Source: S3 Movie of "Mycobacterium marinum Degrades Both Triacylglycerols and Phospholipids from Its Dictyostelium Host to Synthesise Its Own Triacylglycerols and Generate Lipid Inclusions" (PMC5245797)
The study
The authors infect the amoeba Dictyostelium discoideum with Mycobacterium marinum, a relative of the tuberculosis bacterium, and ask how host lipid stores and the host enzymes that make triacylglycerol (Dgat1 and Dgat2) are involved in infection. Bacteria can be inside a vacuole or in the host cytosol.

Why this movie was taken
It is part of following Dgat2 in live infected cells. The Dictyostelium cells express Dgat2-GFP (green), an enzyme that in uninfected cells sits on lipid droplets. The bacteria express mCherry (red). The cells were fed fatty acid before infection to induce lipid droplets. Single panel, two colours merged, live fluorescence microscopy at 42 hours post infection. The file opens with a text card; then frames are 2 s apart, with a printed clock that reads 14 s in the last frame. Scale bar 3 µm according to the card (the legend of the matching figure gives 5 µm for its own panel).

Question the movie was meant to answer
Late in infection, how do Dgat2-GFP-labelled lipid droplets behave relative to the intracellular bacteria over a few seconds?

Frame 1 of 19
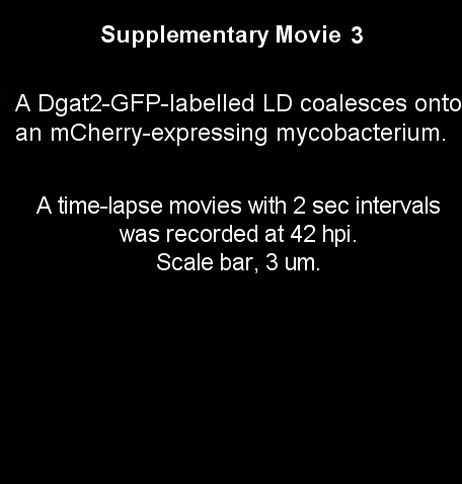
Dictyostelium stores surplus fatty acid much as animal cells do: acyl chains are activated to acyl-CoA and joined to diacylglycerol by Dgat enzymes, and the resulting triacylglycerol collects as an oil core under a single phospholipid layer, the lipid droplet. Dgat2 can sit in that monolayer, probably through a hydrophobic hairpin as in other organisms, so Dgat2-GFP should outline droplets and also report any droplet surface that ends up elsewhere. Fatty acid feeding before infection has stocked these hosts with droplets. M. marinum, marked by mCherry in its cytoplasm, first lives in a vacuole, then damages that membrane and can reach the cytosol; mycobacteria use host lipids as a carbon source and can rebuild them into their own triacylglycerol inclusions.

By 42 hours post infection, a bacterium may be cytosolic, where no vacuole membrane would separate it from a droplet. The experiment asks whether droplets then merely pass by, dock, or spread their coat over the bacterium.

No cell is visible yet, only the card, so the state of the infection cannot be judged. The card states the authors' reading, that a droplet coalesces onto a mycobacterium; the 2 s frames have to show whether Dgat2-GFP actually transfers to the bacterial surface.

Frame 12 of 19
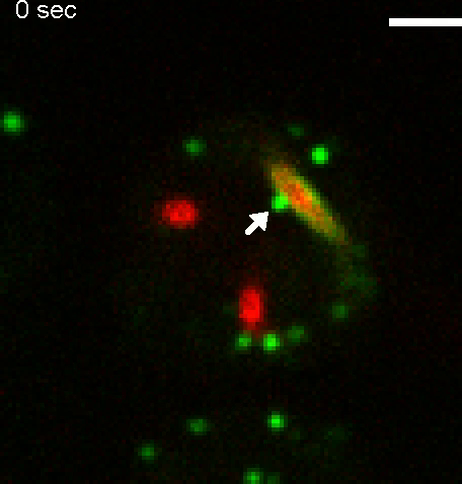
Dgat2 already covers one of the three bacteria when the clock starts, so some transfer, if that is its origin, predates the movie. Along the long rod, Dgat2-GFP lines the flanks and reaches both ends while mCherry is strongest in the middle, as expected for a host-derived coat around bacterial cytoplasm. The other two bacteria are at least as bright in mCherry yet have almost no Dgat2-GFP, which argues against bleed-through; they are probably still enclosed by vacuole membrane, though no vacuole marker is present to test this.

A compact droplet, the arrowed one, abuts the coated rod's side. Its monolayer may be starting to join the coat, but contact in one image could also be docking or overlap in depth. The coat is not uniform: near the middle of the opposite flank it has a Dgat2-rich stretch, perhaps a second droplet or a local lipid store. Two droplets beside the tip of an uncoated bacterium suggest that proximity alone does not spread Dgat2.

The coat could be droplet monolayer lying directly on a cytosolic bacterium, or closely wrapped ER. DGAT2 also resides in the ER of mammalian cells (PMC6322727), and ER tubules gather beside damaged M. marinum vacuoles in Dictyostelium (PMC10653851), so a coat alone does not prove escape.

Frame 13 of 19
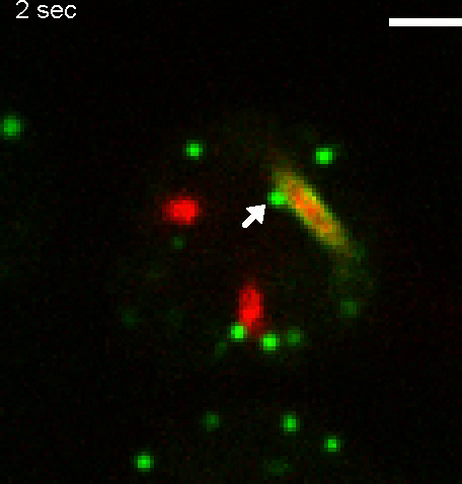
The arrowed droplet stays against the coated bacterium but has not given up its contents: after 2 s it is still compact and bright in Dgat2-GFP, and the coat shows no clear gain. The rod has slid lengthwise by about 0.5 µm while the droplet moved slightly the other way, so their contact lies about 0.7 µm nearer one end of the bacterium. The other two bacteria barely move, so the rod is displaced within the cell and not carried by whole-cell drift. Keeping contact despite this relative movement favours adhesion or a joined, fluid lipid surface over chance overlap in depth, though one interval cannot exclude overlap. Fusion of the droplet with the coat is not shown yet. The Dgat2-rich stretch on the opposite flank persists.

A second droplet offers a useful comparison. It has moved up against the tip of an uncoated bacterium, yet no Dgat2 spreads along that cell, as expected if vacuole membrane still shields it. Other droplets shift or change focus by similar amounts, so cytoplasmic flow, diffusion or motors could explain these movements without directed recruitment.

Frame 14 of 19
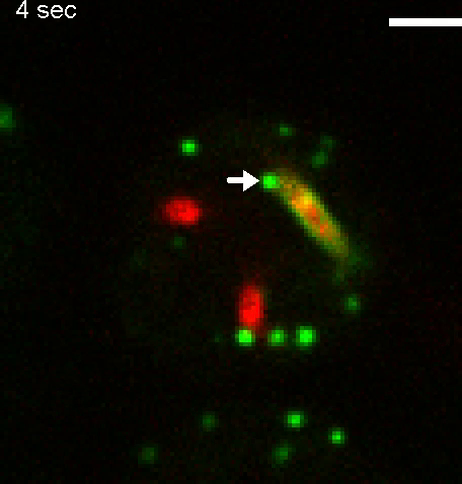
The arrowed droplet has travelled along the coated bacterium instead of sinking into it: its contact has moved from the rod's side to one pole, a shift of about 0.8 µm in 2 s, while the rod itself hardly moved. It stays compact and bright in Dgat2-GFP, so bulk coalescence has still not occurred. Changing position without separating fits a droplet sliding over a fluid lipid surface or held by a mobile tether better than one fixed adhesion site. Thermal motion and cytoplasmic flow could supply the movement.

The Dgat2-rich stretch of the coat, over a third of the way along the rod, is slightly brighter and now overlaps mCherry more. It has been there since 0 s and lies away from the arrowed droplet, so it is a lasting feature and not a delivery from that droplet; a second droplet on the coat would explain it.

The uncoated bacterium also keeps a droplet at its tip, still without Dgat2 spreading. This weakens my earlier inference: lasting contact occurs without a coat, so it cannot by itself indicate joined surfaces.

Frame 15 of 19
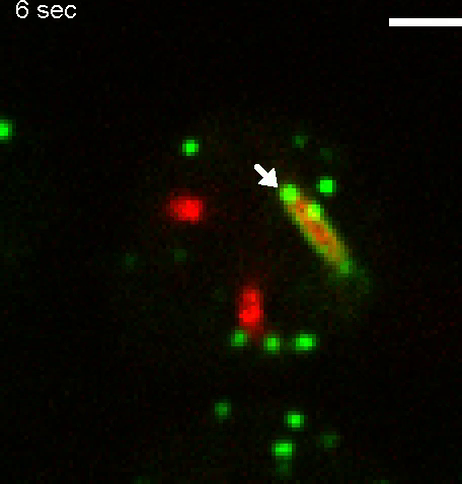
The arrowed droplet follows the coated bacterium through its largest movement yet. The rod slides by about 0.6 µm, away from the pole that carries the droplet, and the droplet travels about 1 µm the same way. It now caps that pole in line with the rod, overlapping some mCherry. A droplet left in free cytoplasm need not have followed, so this favours attachment, although shared flow could carry both. Its Dgat2 signal runs into the coat along both flanks without a visible gap. This is the best evidence so far for a joined monolayer, yet the droplet keeps a compact, bright body. If the surfaces have joined, the oil core has not visibly spread.

The Dgat2-rich stretch on one flank has sharpened into a droplet-sized spot and has moved with the rod. A second droplet on the coat is now the likelier reading. Clearer flanks and a brighter far pole may partly reflect focus, so they do not establish added Dgat2.

Another droplet brightens beside the rod but remains separate. At the uncoated bacterium, the tip droplet has slipped slightly aside, consistent with looser contact.

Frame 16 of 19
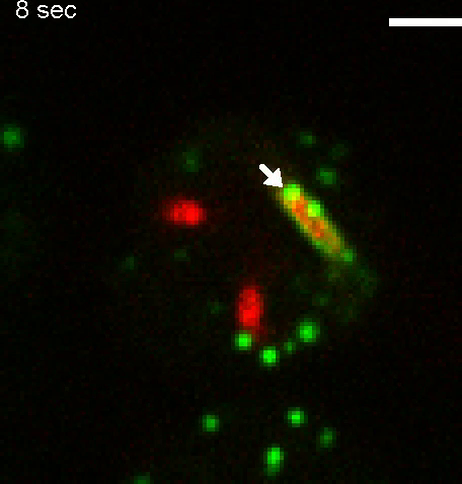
The arrowed droplet and the coated bacterium are still moving relative to each other, now with more of their surfaces in register. The rod has reversed and slid back by about 0.4 µm, while the droplet has barely moved. The droplet therefore no longer caps the pole: a short stretch of coated bacterium projects past it, and more of its Dgat2 signal overlaps mCherry. It looks more embedded in the coat, but it is still compact and bright, so its oil has not visibly spread, and it could simply lie above or below the rod.

The second Dgat2-rich spot stays on its flank but also lags, slipping about 0.3 µm along the coat. Having followed the rod over the previous 2 s, it now lets the rod slide past. This favours a separate, loosely held droplet over a fixed local swelling.

The neighbouring droplet beside the rod moves away and dims, probably leaving focus, so not every nearby droplet is captured. A droplet is again snug against the uncoated bacterium's tip, still without Dgat2 spreading. A small Dgat2 spot at the coated rod's far pole keeps up with it; the faint signal beyond could be ER or out-of-focus lipid.

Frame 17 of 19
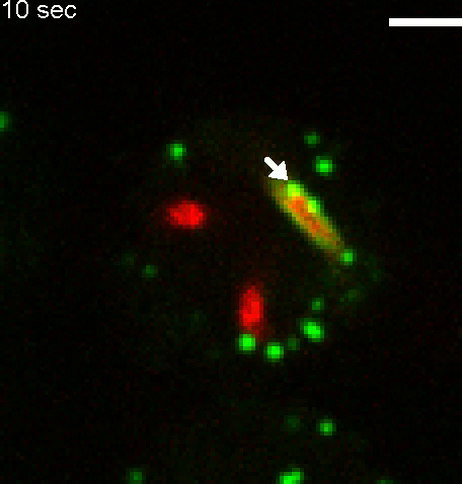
The arrowed droplet has crossed the coated bacterium: it now lies toward the flank opposite its first contact, on the same side as the second Dgat2-rich spot. Its Dgat2 signal joins that spot in an almost continuous band. This could be early flattening as the droplet merges with the coat, or two droplets about 1 µm apart blurred together. Both bright centres remain, so complete coalescence has not occurred. A droplet that passes from one flank over the rod to the other is probably rolling or sliding around its surface.

The rod slides on in the same direction by a further 0.2–0.3 µm, and both droplets move by a similar amount, mostly with it, slipping only about 0.1 µm along the coat. They are therefore partly coupled to the bacterium, more than in the previous 2 s.

Dgat2 at the opposite pole resolves into a compact spot just off the tip, so the brightening I put partly down to focus probably includes a third droplet. It stays still as the rod moves, so its hold is weaker. The uncoated bacterium hardly moves while its tip droplet shifts by about 0.2 µm, still without Dgat2 transfer.

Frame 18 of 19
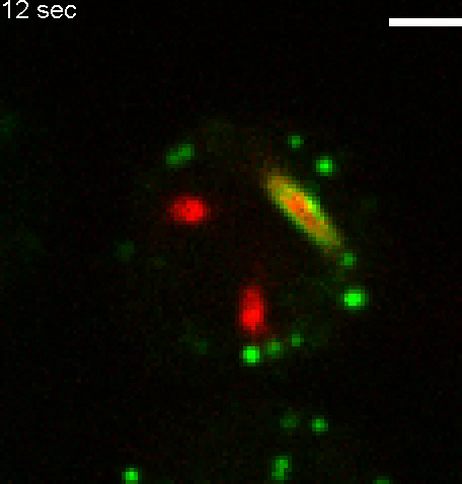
The arrowed droplet has lost its bright, compact body, and it is open whether it has merged with the coat or left focus. A dimmer Dgat2 patch remains within about 0.15 µm of where the droplet was, and Dgat2 now runs more evenly around that end of the rod. A joined, fluid monolayer could spread Dgat2 within 2 s, while the oil, which Dgat2 does not mark, may spread between coat and bacterium. Equally, the droplet may have rolled above or below the rod: several other droplets dim in the same interval. The coat cannot decide it. Its Dgat2 signal changes no more than between earlier frames, and one small droplet would add only a few percent to a rod over 4 µm long.

The second Dgat2-rich spot persists on its flank, still distinct, so only one of the two neighbouring bodies has faded strongly.

The third droplet stays put as the rod slides away by about 0.4 µm, opening a gap, so it was not firmly joined. A bright droplet appears further off, either moving about 2 µm or entering focus. The uncoated bacterium's tip droplet moves about 0.5 µm off, again without transferring Dgat2.

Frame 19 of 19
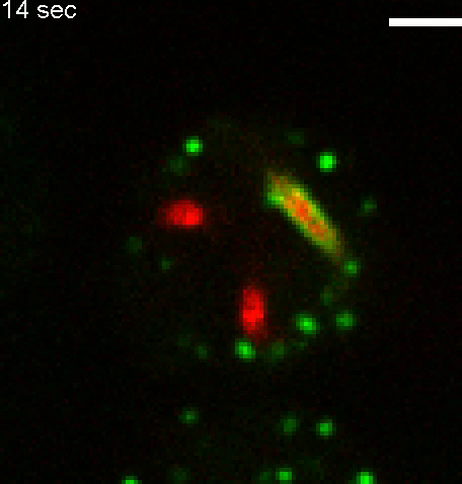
The coated bacterium again carries a compact Dgat2-rich body, about 0.9 µm from the pole near which the arrowed droplet was last distinct, but on the flank where that droplet first made contact. The Dgat2-rich spot on the opposite flank has faded without vanishing. If the body is the arrowed droplet, it did not dissolve into the coat at 12 s but rolled around the rod out of focus; it is dimmer than before, so partial merging or a different droplet are also possible. The body bulges from the flank and its Dgat2 runs into the coat, fitting partial coalescence or tight docking. Full spreading of its oil is not shown.

The rod reverses again, and it and the third droplet drift the same way by about 0.3 µm, roughly keeping their gap, probably in shared cytoplasmic flow. Free droplets rearrange more. The uncoated bacterium still has a droplet near its tip and gains no Dgat2.

Over 14 s, then, droplets remain mobile around a stably Dgat2-coated bacterium. The coat itself is the strongest sign of host lipid-droplet protein on a bacterial surface; the movie supports close association, but the fusion step remains an inference.

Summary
Fed fatty acid, Dictyostelium stores it as triacylglycerol in lipid droplets, whose surface monolayer carries Dgat2. M. marinum can damage its vacuole and reach the cytosol, where a droplet could touch it directly. By 42 hours post infection, one of three bacteria already has a Dgat2-GFP coat at 0 s and keeps it through 14 s; the other two stay uncoated, perhaps because vacuole membrane shields them.

The arrowed droplet sits on the coated rod's side at 0–2 s, reaches a pole by 4 s and caps it in line with the rod at 6 s, after following the rod's 0.6 µm slide. At 8–10 s it overlaps the bacterium, crosses toward the opposite flank and forms a nearly continuous band with a second Dgat2-rich spot, which has been on the coat since 0 s. At 12 s only a dimmer patch remains near its place; at 14 s a compact body bulges from the flank where contact began. The droplet may have merged partly, rolled around the rod, or been replaced. Cytoplasmic flow or thermal motion could drive these movements.

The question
The movie answers partly. Droplets are highly mobile, and one stays closely associated with a coated bacterium from 0 to 10 s while its contact shifts from side to pole to the opposite flank. Its Dgat2 signal runs into the coat at 6–10 s, which fits coalescence. Fusion is not clearly shown: the dimming of the droplet at 12 s is followed by a compact body at 14 s, and the coat gains no Dgat2 beyond its frame-to-frame variation. A droplet near an uncoated bacterium's tip transfers no visible Dgat2, so proximity is not sufficient. The coat formed before 0 s, so its origin is not recorded. In the authors' companion movie at 24 hours, some droplets likewise stay attached to bacteria as discrete bodies for nearly a minute, so stable docking without spreading does occur.

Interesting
1. Dgat2 coats only one bacterium, although the three probably share a host cell. Vacuole escape could decide this, but wrapped ER is an alternative, since ER tubules gather beside damaged M. marinum vacuoles (PMC10653851). The difference is clear, the cause uncertain; vacuole-membrane and ER markers, or escape-deficient ESX-1 mutants, would test it.

2. The coated bacterium looks longer than the others, about 4 µm against about 2 µm, with similar mCherry brightness. Lipid access might alter its growth, but tilt alone could explain the length, so confidence is low. Three-dimensional imaging, with a growth reporter and a neutral-lipid dye to show bacterial inclusions, would help.

3. Droplets change position along and across the coated rod while the coat keeps its extent, and the rod slides lengthwise in both directions, by up to 0.6 µm in 2 s, while the other bacteria move much less. The droplets follow it in some intervals and slip in others. This suggests a fluid lipid surface or loose tethers, and passive jostling rather than directed motility; confidence is moderate. Bleaching part of the coat would show whether Dgat2 diffuses along it or arrives from a droplet. Faster volumetric imaging with an oil dye would separate rolling from fusion, and actin or microtubule inhibitors would test what moves the rod and droplets.

